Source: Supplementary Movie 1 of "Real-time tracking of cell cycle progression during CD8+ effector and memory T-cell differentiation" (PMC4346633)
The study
The authors use T cells from transgenic mice carrying the Fucci cell cycle reporters to follow the divisions of individual CD8+ T cells, in influenza-infected mice and in culture.

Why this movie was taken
It is part of the single-cell tracking in culture. Mouse spleen CD8+ T cells were labelled with a division-tracking dye, stimulated with anti-CD3ε and anti-CD28, grown in IL-2, sorted as the 8th division generation and loaded into a microgrid array with IL-2. Each square is one well. Grey is bright field. Reporters: mKO2 (G0/G1; presumably the red/orange) and mAG (S/G2/M; presumably the green); a cell can also show both or neither, and early G1 can be unlabelled. Confocal, 20× objective, 6–8 z-planes 0.8–1.2 µm apart. First day of imaging, one area of several. The caption says a frame every 3–4 min; the printed clock (0 to about 16 h 21 min, 198 frames) averages about 5 min. No scale bar.

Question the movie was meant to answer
When does each cell divide, and how does its reporter colour change over time?

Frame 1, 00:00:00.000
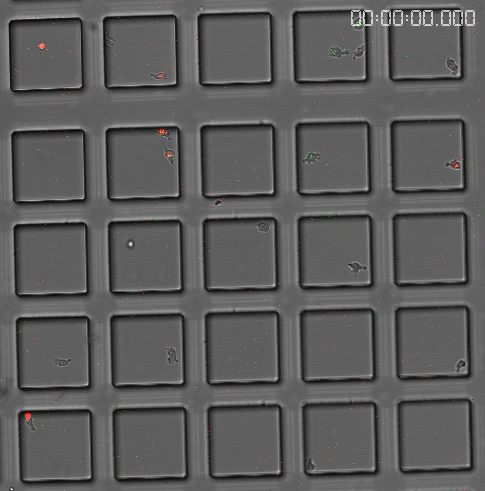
These are activated CD8+ T cells that have already divided about eight times and now grow in IL-2, each confined to a microwell so that its descendants stay traceable. IL-2 signalling through STAT5 and PI3K normally supports survival and the growth needed to enter another cycle. The Fucci reporters read that cycle through protein destruction: the mKO2-Cdt1 fragment accumulates in G1 and is degraded once S phase starts, while the mAG-Geminin fragment builds up through S/G2/M and is destroyed by APC/C from late mitosis. The recording will test when each cell divides and how long it spends in each phase.

The population starts out of step, as expected so many divisions after a shared stimulus. About six cells carry mKO2, placing them in G0/G1, and about three show weaker, patchy mAG, consistent with S/G2/M. The remaining cells, about half, have no clear signal; some are probably in early G1 before mKO2 builds up, but dim reporter could be lost in the speckled background. mKO2 alone cannot separate cycling G1 cells from those leaving the cycle. Many cells are elongated with a narrow tail, probably a uropod, the polarised form of a crawling T cell, and none is clearly in mitosis.

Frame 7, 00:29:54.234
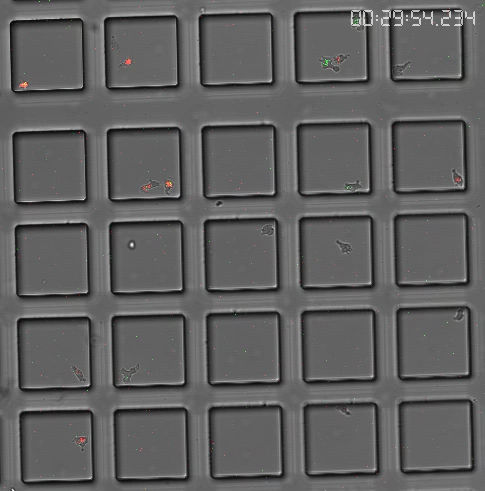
The cells are crawling within their wells while their cycles advance too slowly to produce a division in half an hour: each well keeps its starting cell count. Most cells repeatedly change shape and direction, some crossing much of a well between successive images. This is probably actin-driven protrusion at the front with myosin contraction pulling in the rear. One rounded, unlabelled cell in the middle row stays in its corner, so motility varies.

In the well holding two mKO2-positive cells, one cell shows mKO2 and mAG together at several time points. This fits the G1/S transition, when mAG-Geminin begins to accumulate before mKO2-Cdt1 has been fully cleared. Sustained mAG with falling mKO2 would confirm S-phase entry.

Elsewhere, faint mKO2 now appears in a few previously blank cells. They may be building it up in G1, but signals flicker as moving cells shift through the confocal planes, so I would not call these phase changes yet.

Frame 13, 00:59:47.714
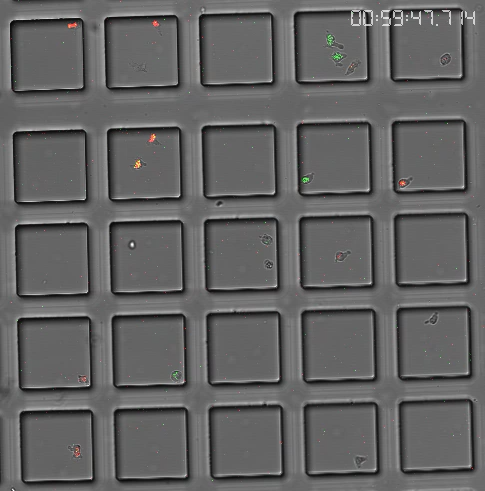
The cells spend this half hour in interphase, and no cell divides. In the middle-row well of the rounded, parked cell, a second body is present from about 45 min, but it is not a daughter: it appears in one step about a third of the well away, it is smaller and granular, and the original cell keeps its size with no furrow. A dead cell or fragment settling into the focal plane is the likelier source, and it drifts passively over the next images. The parked cell itself stays round with only specks of mAG, so its rounding does not mark mitosis.

The G1/S candidate still carries mAG and mKO2 together, which strengthens that reading, but mKO2 has not cleared, so S-phase entry is incomplete.

A cell in the fourth row, earlier counted as blank, shows mAG repeatedly and is probably in S/G2/M. The mAG cells in the upper wells fade and recover together without dividing, so this is focus and not Geminin loss; some "unlabelled" cells are therefore not in early G1.

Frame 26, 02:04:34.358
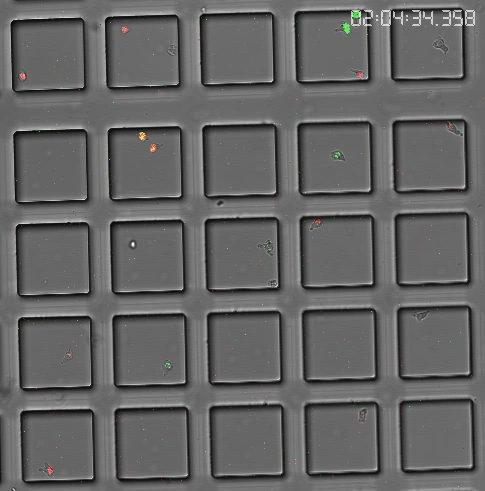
The crawling cells are spending this hour in interphase, with no division. The clearest progress is in the well with the G1/S candidate. That cell still carries mAG and mKO2 together, and its neighbour, mostly mKO2 before, now shows some mAG too. Both are probably crossing G1/S, the neighbour lagging: mAG-Geminin accumulates as APC/C-Cdh1 switches off, while mKO2-Cdt1 awaits SCF-Skp2-driven destruction. mKO2 has persisted for over an hour in the first cell, so this transition is slow or its clearance incomplete.

In the upper well with three cells, the two mAG cells look brighter in the latest images, consistent with Geminin building up through S/G2, though focus contributes. Their companion now shows clearer mKO2, placing it in G1.

Two cells are probably starting to die. In the second top-row well, the unlabelled cell stops crawling at about 1 h 24 min, becomes ragged and then a round, granular body while its mKO2-positive wellmate crawls on. In the middle row, the parked cell shows weak mAG and, by 2 h 04 min, throws out blebs, as in apoptosis. The small granular body below it stays inert.

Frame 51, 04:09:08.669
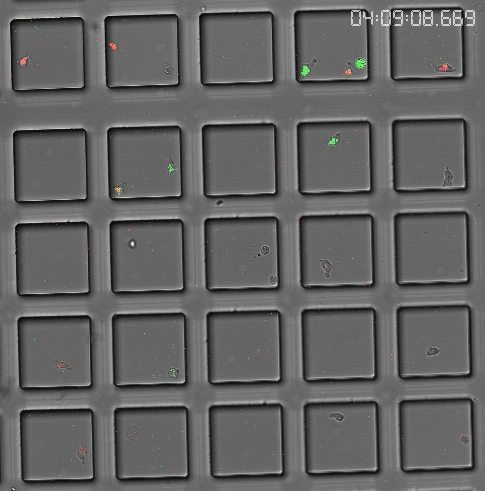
Cells in two wells have now left G1. In the well with the two double-positive cells, one loses visible mKO2 by about 3 h 10 min but keeps mAG, the sustained pattern needed to confirm G1/S, consistent with SCF-Skp2 destroying mKO2-Cdt1 as replication begins. Its neighbour remains double-positive and follows more slowly. In the end well of the same row, the mKO2-positive cell loses its signal after about 2 h 30 min and then shows only occasional mAG specks, so it has probably entered S phase before much Geminin accumulated.

Other cells advance too. The lone cell in the top end well, blank earlier, builds up mKO2 progressively, so it is moving through G1, and the third-row cell shows weak mKO2 repeatedly. In the upper well, one mAG cell stops crawling by about 3 h 20 min and becomes a round body with mAG spread across it, while its mAG-positive partner keeps crawling.

The middle-row cell is dying: after blebbing it sheds small fragments and shrinks to a smooth sphere, still with weak mAG. The granular body in the second top-row well stays inert. A faintly mKO2-positive round body comes into view in the bottom-row end well; it never crawls and is probably a dead cell that drifted in.

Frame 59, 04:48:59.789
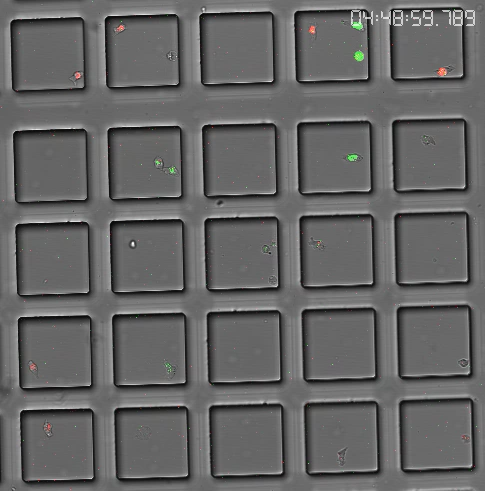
The round mAG cell in the upper well has stopped behaving like its neighbours, and mitosis is an unlikely reason. It has been round and parked since about 3 h 20 min, roughly an hour and a half, whereas mitosis in cycling lymphocytes usually takes well under an hour. Its mAG fills almost the entire outline, whereas in crawling cells it occupies only part of the body, as expected for nuclear Geminin. That could reflect a compact cell with little cytoplasm, a blocked late G2 or mitosis, or a dying cell whose nucleus leaks. Its mAG-positive partner rounds up briefly around 4 h 29 min, then elongates again, so it is still in interphase.

In the G1/S well, the lagging neighbour now shows mainly mAG from about 4 h 29 min, suggesting that it is clearing mKO2-Cdt1 roughly an hour or more after its companion. Its signal is patchy, so entry into S phase is probable, not certain.

In the first well of the fourth row, a cell that was nearly blank is building up mKO2, so it is moving through G1. The lone mAG cell in the second row dims and recovers without dividing, consistent with movement through focus. No well gains a clear daughter.

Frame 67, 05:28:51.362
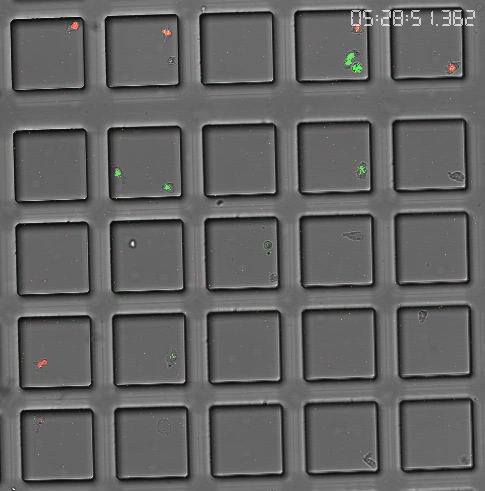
The second cell in the G1/S well has probably completed the transition too: both cells now show mAG without visible mKO2 throughout these 40 minutes, even as they crawl apart. Continued loss through several positions makes mKO2-Cdt1 clearance more likely than a focus effect, so both are probably in S phase, having started out of step. The third-row cell may be following them: the weak mKO2 seen repeatedly until about 4 h 20 min has gone, and specks of mAG appear from about 5 h 10 min, so it is probably crossing G1/S with both reporters dim.

In the upper well, the round mAG cell has stayed parked and bright for more than two hours without dividing. Persistent mAG means APC/C has not destroyed Geminin, so late G2 arrest, a blocked mitosis or loss of viability all fit better than normal mitosis. Its mAG-positive partner rounds for a while, then elongates beside it, while the mKO2-positive companion keeps crawling; three cells remain.

Elsewhere, the cell in the first well of the fourth row brightens strongly in mKO2 as its G1 continues, and the other bright mKO2 cells stay in G1 or G0 and remain motile.

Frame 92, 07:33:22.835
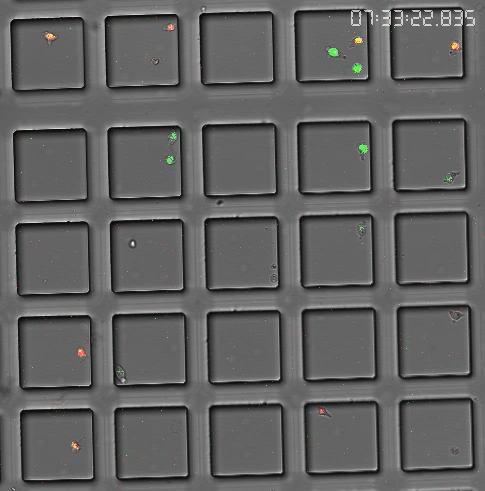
Several cells are crossing into or advancing through S phase over these two hours, without a visible division. In the upper well, the mKO2-positive companion gains mAG by about 6 h 30 min and stays double-positive, so it is probably crossing G1/S while its two mAG neighbours are further on. The cell in the adjacent end well shifts the same way, with mKO2 still dominant. Two other mKO2 cells, in the first wells of the top and bottom rows, show overlap less consistently.

Two cells that showed mKO2 earlier and then lost it now build up mAG: the second-row end-well cell, from about 6 h 10 min, and the third-row cell, more steadily from about 7 h. In both, the interval with neither reporter clearly visible lies between mKO2-Cdt1 loss and strong mAG, so a blank cell is not always in early G1.

In the fourth-row end well, faint mKO2 appears from about 6 h 40 min, so that cell is moving through G1.

The upper mAG pair remains undivided: one crawls with a tail, while the long-rounded one stays parked with its mAG undiminished. The dying middle-row cell loses its last mAG by about 6 h 10 min and collapses into a small remnant, completing its death.

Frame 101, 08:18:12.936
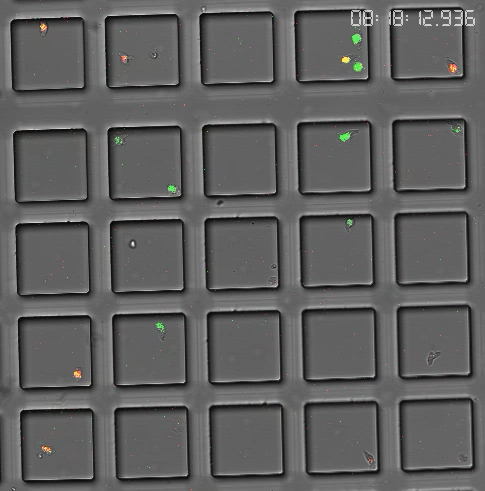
The cells are progressing through S/G2 and G1/S without dividing; every well keeps its count. In the upper well, the double-positive companion now carries mAG and mKO2 in near-balance throughout these 45 minutes, while the neighbouring end-well cell stays mKO2-dominant. Both are probably still crossing G1/S, with Geminin accumulating before Cdt1 is cleared. The mKO2 cell in the first well of the fourth row shows growing overlap with mAG toward the end, so it may be starting the same transition.

The brightest mAG cell in the second row crosses its well repeatedly, its mAG-filled nucleus ahead of an unlabelled trailing uropod. High Geminin therefore does not stop migration. The weaker mAG cells in the second and third rows keep a patchy signal while crawling, probably because they are earlier in S phase, though focus contributes.

The long-rounded upper mAG cell remains undivided and almost stationary, so it has not passed the APC/C-driven loss of Geminin; prolonged G2 or arrest both fit.

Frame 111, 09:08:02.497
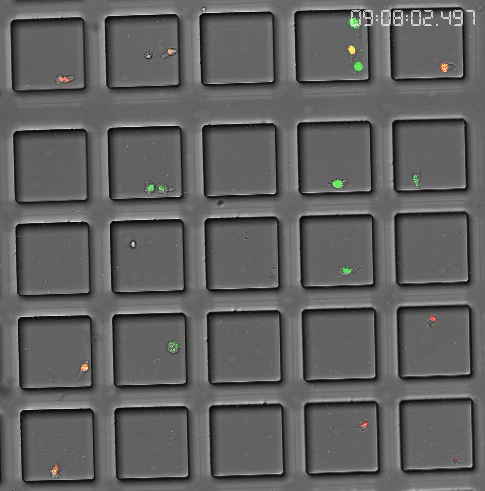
The lone mAG cell in the second well of the fourth row has probably entered mitosis. It was still tailed at the start, and its mAG was compact and nuclear-looking just before 9 h. By 9 h 08 min the cell is a smooth, larger circle with dimmer mAG spread throughout. Nuclear envelope breakdown would dilute Geminin into the cytoplasm this way, as cortical tension rounds the cell. The long-rounded upper cell differs, staying small, bright and undivided for hours. Two daughters losing mAG would confirm mitosis; so far I see one cell.

Other cells are moving through G1. The cell in the end well of the fourth row, only faintly labelled in the previous two hours, strengthens in mKO2 from about 8 h 33 min while crawling, so its mKO2-Cdt1 is accumulating, and the bottom-row cell in the fourth well also strengthens.

The upper double-positive cell keeps both reporters, still not clearing Cdt1.

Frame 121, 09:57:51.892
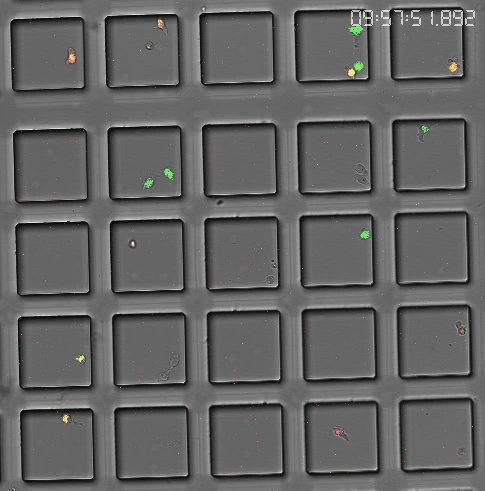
Two cells have divided, the first clear divisions in this area. The fourth-row cell suspected of mitosis loses its diffuse mAG between about 9 h 08 min and 9 h 23 min, and its well then holds two unlabelled cells, still joined by a thin strand at the end, probably a late intercellular bridge awaiting abscission. The bright mAG cell in the second row still crawls with compact signal at 9 h 18 min, is round with mAG throughout by 9 h 23 min, and by 9 h 43 min has no mAG and two apposed outlines. APC/C-driven Geminin destruction fits both losses, and the daughters are blank because mKO2-Cdt1 has not yet accumulated.

Rounding to reporter loss took this cell roughly 10–25 min, so the upper cell, round and bright for hours, is not in normal mitosis. The mKO2-dominant cells in the first wells of the bottom two rows now show strong mAG overlap, so both are probably crossing G1/S.

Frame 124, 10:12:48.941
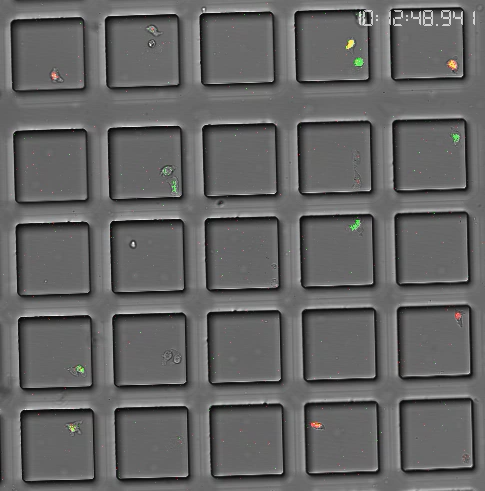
The dividing families move through early G1 while an older cell enters S phase. Both daughter pairs remain essentially unlabelled; the second-row pair shows only a speck or two of mKO2. This pair elongates and spreads apart; the fourth-row pair draws back together with no strand visible, so I cannot time abscission.

In the first wells of the bottom two rows, the double-positive cells shift toward mAG, the fourth-row one showing little mKO2 at the end, consistent with Cdt1 destruction as S phase begins. It had carried both reporters for roughly 3 h, so this transition too is slow.

In the second-row well whose two cells crossed G1/S between about 3 h and 4.5 h, the brighter cell dims in the last image, its mAG forming a patchy ring. The cell has not enlarged into the smooth circle that preceded the two divisions, and its edge still protrudes, so movement through focus is likelier than mitosis. Its neighbour stays tailed.

The crawling mAG cell in the upper well loses its bright signal at the top edge, but the clock overlaps it, so mitosis is only a guess.

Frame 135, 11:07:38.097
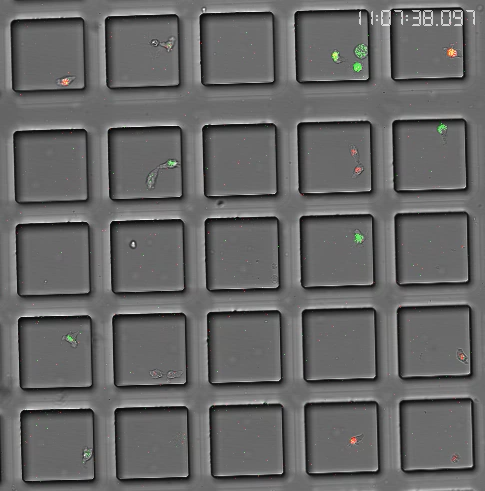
The second-row daughters are moving through early G1 almost in step. Faint mKO2 appears in both from about 10 h 33 min and is clear in both nuclei by 11 h 08 min, so mKO2-Cdt1 becomes detectable roughly 50 min after the parent lost mAG. This supports reading the blank newborns as early G1. The fourth-row daughters, born slightly earlier, show at most a trace, so accumulation rates probably differ between families.

In the upper well, the crawling mAG cell has probably entered mitosis: compact mAG is back at 10 h 33 min, but from about 10 h 58 min the cell is a large circle with dimmer mAG throughout, fitting nuclear envelope breakdown. Its long-rounded neighbour stays small and bright. Their double-positive companion shifts toward mAG, so Cdt1 clearance is finally advancing, and the cells in the first wells of the bottom two rows are now mAG without clear mKO2, probably in S phase.

In the second-row pair that crossed G1/S, bright mAG returned by 10 h 23 min, and both cells remain undivided and in interphase.

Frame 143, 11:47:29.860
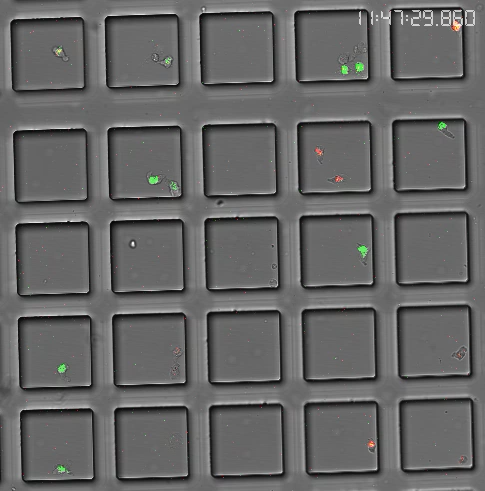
The crawling mAG cell in the upper well has divided, confirming mitosis. Its diffuse mAG is still present at 11 h 08 min but gone by 11 h 13 min, leaving a large, unlabelled, oval cell, and two apposed daughters are clear by 11 h 28 min. Geminin loss within about 5 min fits abrupt APC/C activation around anaphase, just before cytokinesis. The daughters soon elongate and move apart, still blank in early G1. Both original mAG cells carried the reporter from the start, so this S/G2/M lasted at least 11 h. Its long-rounded wellmate stays bright and undivided, which makes arrest or loss of viability more likely than a very long G2.

Their companion now shows mAG without clear mKO2, completing a transition begun about 5 h earlier, so Cdt1 clearance can be slow. Two top-row cells that also carried both reporters for hours reach the same point: the second-well cell loses mKO2 by about 11 h 22 min, and the first-well cell starts losing it near the end. The second-well cell crawls with its tail attached to the dead, granular body in its well, which it drags along.

The second-row daughters accumulate more mKO2, while the fourth-row pair shows only faint signal, so the two families still differ.

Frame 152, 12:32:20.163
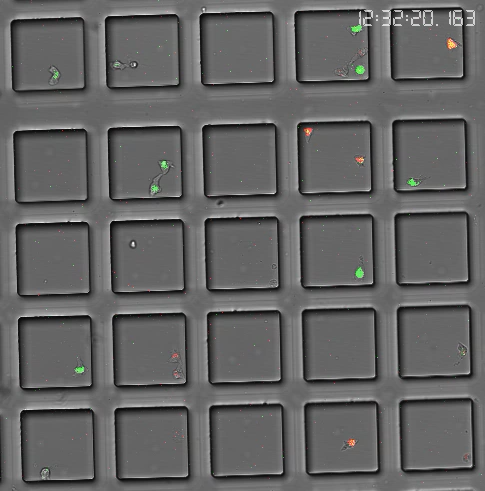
The newborn cells are advancing through G1, and one family may already be nearing S phase. Both second-row daughters brighten in mKO2 almost in step, and patches of mAG overlap appear from about 12 h 07 min, so Geminin may be starting to accumulate under 3 h after birth. The overlap flickers, so G1/S is only probable. The fourth-row daughters now both show clearer mKO2, still weaker. In the upper well, the youngest pair gains faint mKO2 from about 12 h 17 min, roughly an hour after the parent lost mAG, close to the delay in the second-row family.

The top-row first cell shifts from overlap to mainly weak mAG, consistent with Cdt1 clearance, while the end-well cell stays double-positive.

The bottom-row first cell appears round with dim mAG at 12 h 27 min and nearly blank at 12 h 32 min. Mitosis would imply a very short S/G2, so focus loss is as likely until two daughters appear. The long-rounded upper cell remains round and undivided.

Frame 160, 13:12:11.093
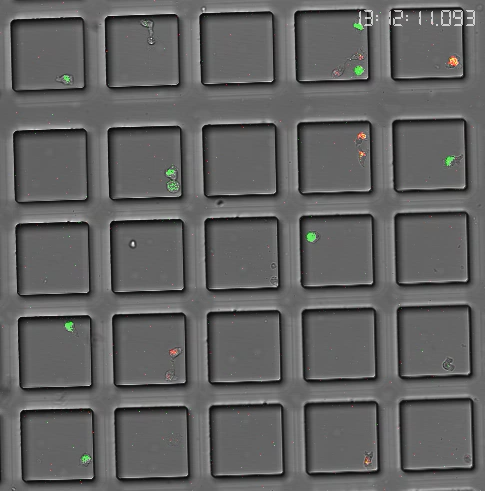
One cell in the second-row well whose pair crossed G1/S near 3–4.5 h is probably entering mitosis. From about 12 h 52 min it is a broad, tailless circle that stays in place, and from 12 h 57 min its mAG lies throughout the outline, as expected for Geminin after nuclear envelope breakdown. Its neighbour keeps compact mAG. If correct, S/G2 lasted roughly 8.5–10.5 h, depending on which of the two this is. The enlarged circle, held over several images, is stronger evidence than dimming alone, but mAG loss and two daughters are still needed.

The second-row daughters now show mKO2 with mAG in nearly every image while crawling, which strengthens the G1/S reading about 3 h after birth. The fourth-row and upper-well daughters remain in G1, with weaker mKO2 that is uneven between sisters.

The bottom-row first cell regains bright mAG by 12 h 37 min and remains single, so its earlier fading was focus, not mitosis. The third-row mAG cell rounds briefly, re-forms a tail and rounds again with compact mAG, so it is still in interphase, probably G2.

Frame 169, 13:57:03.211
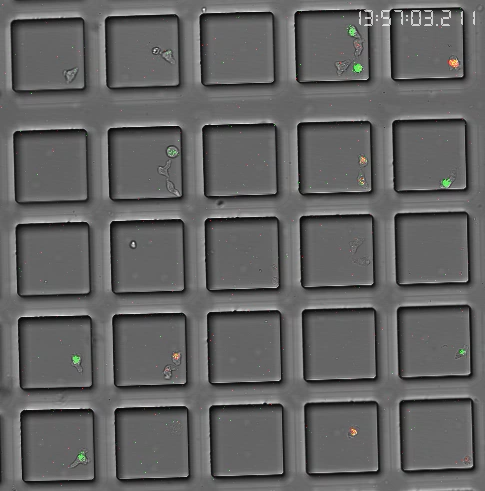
Two more cells have divided, and a third is probably in mitosis. In the second-row well whose pair crossed G1/S together, the broad mAG-filled cell loses its signal between 13 h 12 min and 13 h 17 min, when two unlabelled, apposed daughters already lie beneath its neighbour. This confirms mitosis after roughly 8.5–10.5 h in S/G2/M. The daughters elongate by about 13 h 42 min. The neighbour keeps compact mAG until 13 h 52 min, then becomes round with dim mAG throughout by 13 h 57 min, so it probably follows about an hour behind.

The third-row cell also divides: mAG fills its outline from 13 h 17 min, spreads through a larger circle by 13 h 27 min and is gone by 13 h 37 min, leaving two apposed blank daughters that then elongate. Its mKO2 had disappeared by about 5 h, so S/G2/M lasted roughly 8.5 h.

The older second-row daughters now balance mAG against mKO2, further supporting G1/S about 4 h after birth. The fourth-row end-well cell gains mAG without clear mKO2, so it has probably entered S phase. The long-rounded upper cell remains undivided.

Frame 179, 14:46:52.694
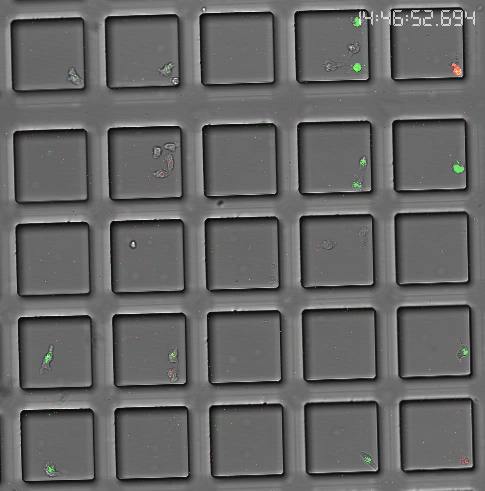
Two sister cells have left G1 almost together, and another mitosis is complete. The older second-row daughters lose mKO2 from about 14 h 07 min and show mAG without clear mKO2 by 14 h 22 min, about 4.5 h after birth. The loss persists as both crawl, so Cdt1 destruction and S-phase entry are likely. The lone bottom-row cell in the fourth well, double-positive since at least 12 h 47 min, loses its mKO2 by about 14 h 32 min; the final fall takes only about half an hour, so Cdt1 clearance can be quick once it starts, unlike in the end-well cell that keeps both reporters. In the fourth-row pair, one sister gains mAG while the other stays mainly mKO2, so siblings can also diverge.

In the other second-row well, the round mAG-filled cell loses its signal between 14 h 12 min and 14 h 17 min, and four cells are now present, confirming that division. Its earlier-born neighbours show faint mKO2 roughly 50–60 min after Geminin loss, repeating the delay in two other families.

The bottom-row first cell dims and recovers, probably through focus; the long-rounded upper cell is unchanged.

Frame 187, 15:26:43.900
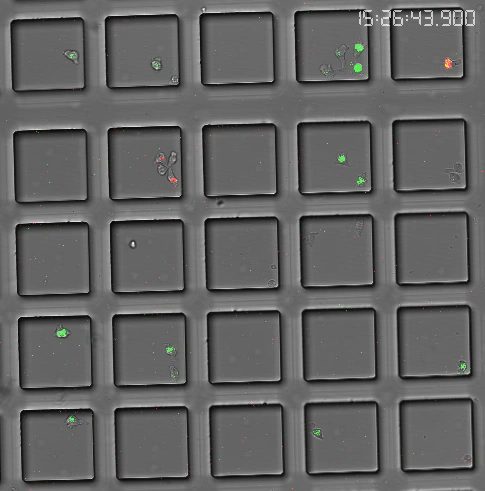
Another cell has divided, the lone mAG cell in the second-row end well. It becomes a broad circle filled with mAG by 14 h 52 min and loses the signal between 15 h 02 min and 15 h 07 min. Two unlabelled cells are side by side soon after, so APC/C-driven Geminin loss again accompanies exit from mitosis. This well held one cell throughout: it lost mKO2 at about 2.5 h and built up clear mAG from about 6 h, so its S/G2/M lasted about 9 h by mAG, or up to 12.5 h if S phase began when mKO2 fell.

In the upper well, both daughters born near 11 h 13 min now show weak mAG without clear mKO2, so they are probably entering S phase about 4 h after birth. In the fourth-row pair, the lagging sister loses most of its mKO2 after about 15 h 07 min and shows faint mAG, so it probably follows its sibling.

Two of the four second-row cousins show clear mKO2. The third-row daughters remain blank nearly 2 h after Geminin loss, so their mKO2 build-up is slower or too dim to see. The double-positive end-well cell has lost about a third of its mAG since 13 h while mKO2 holds steady, so it is drifting back toward a G1-like state instead of entering S phase. The long-rounded upper cell is unchanged.

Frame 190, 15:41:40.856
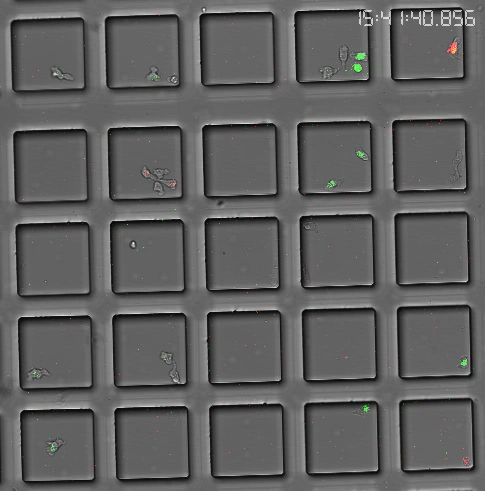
The cells are spending these 15 minutes in interphase, with no new division. The newest daughters, in the second-row end well, have switched from rounded, apposed cells to elongated, end-to-end ones as they resume crawling. They remain unlabelled about 35–40 min after the parent lost mAG, still within the 50–60 min that mKO2-Cdt1 took to become detectable in other families. The contact between them could be a residual bridge or simply touching tails.

The older second-row sisters keep compact mAG without clear mKO2 while crawling freely, which supports continued S phase. Two of the four cousins still show mKO2, so they hold in G1, and the third-row daughters stay blank.

The first cell in the fourth row and the neighbouring pair dim late without any rounding or increase in cell number. Nearby cells fade too, so focus is likelier than Geminin destruction. In the upper well, the former companion changes shape beside the unchanged long-rounded cell, so only the latter looks stalled.

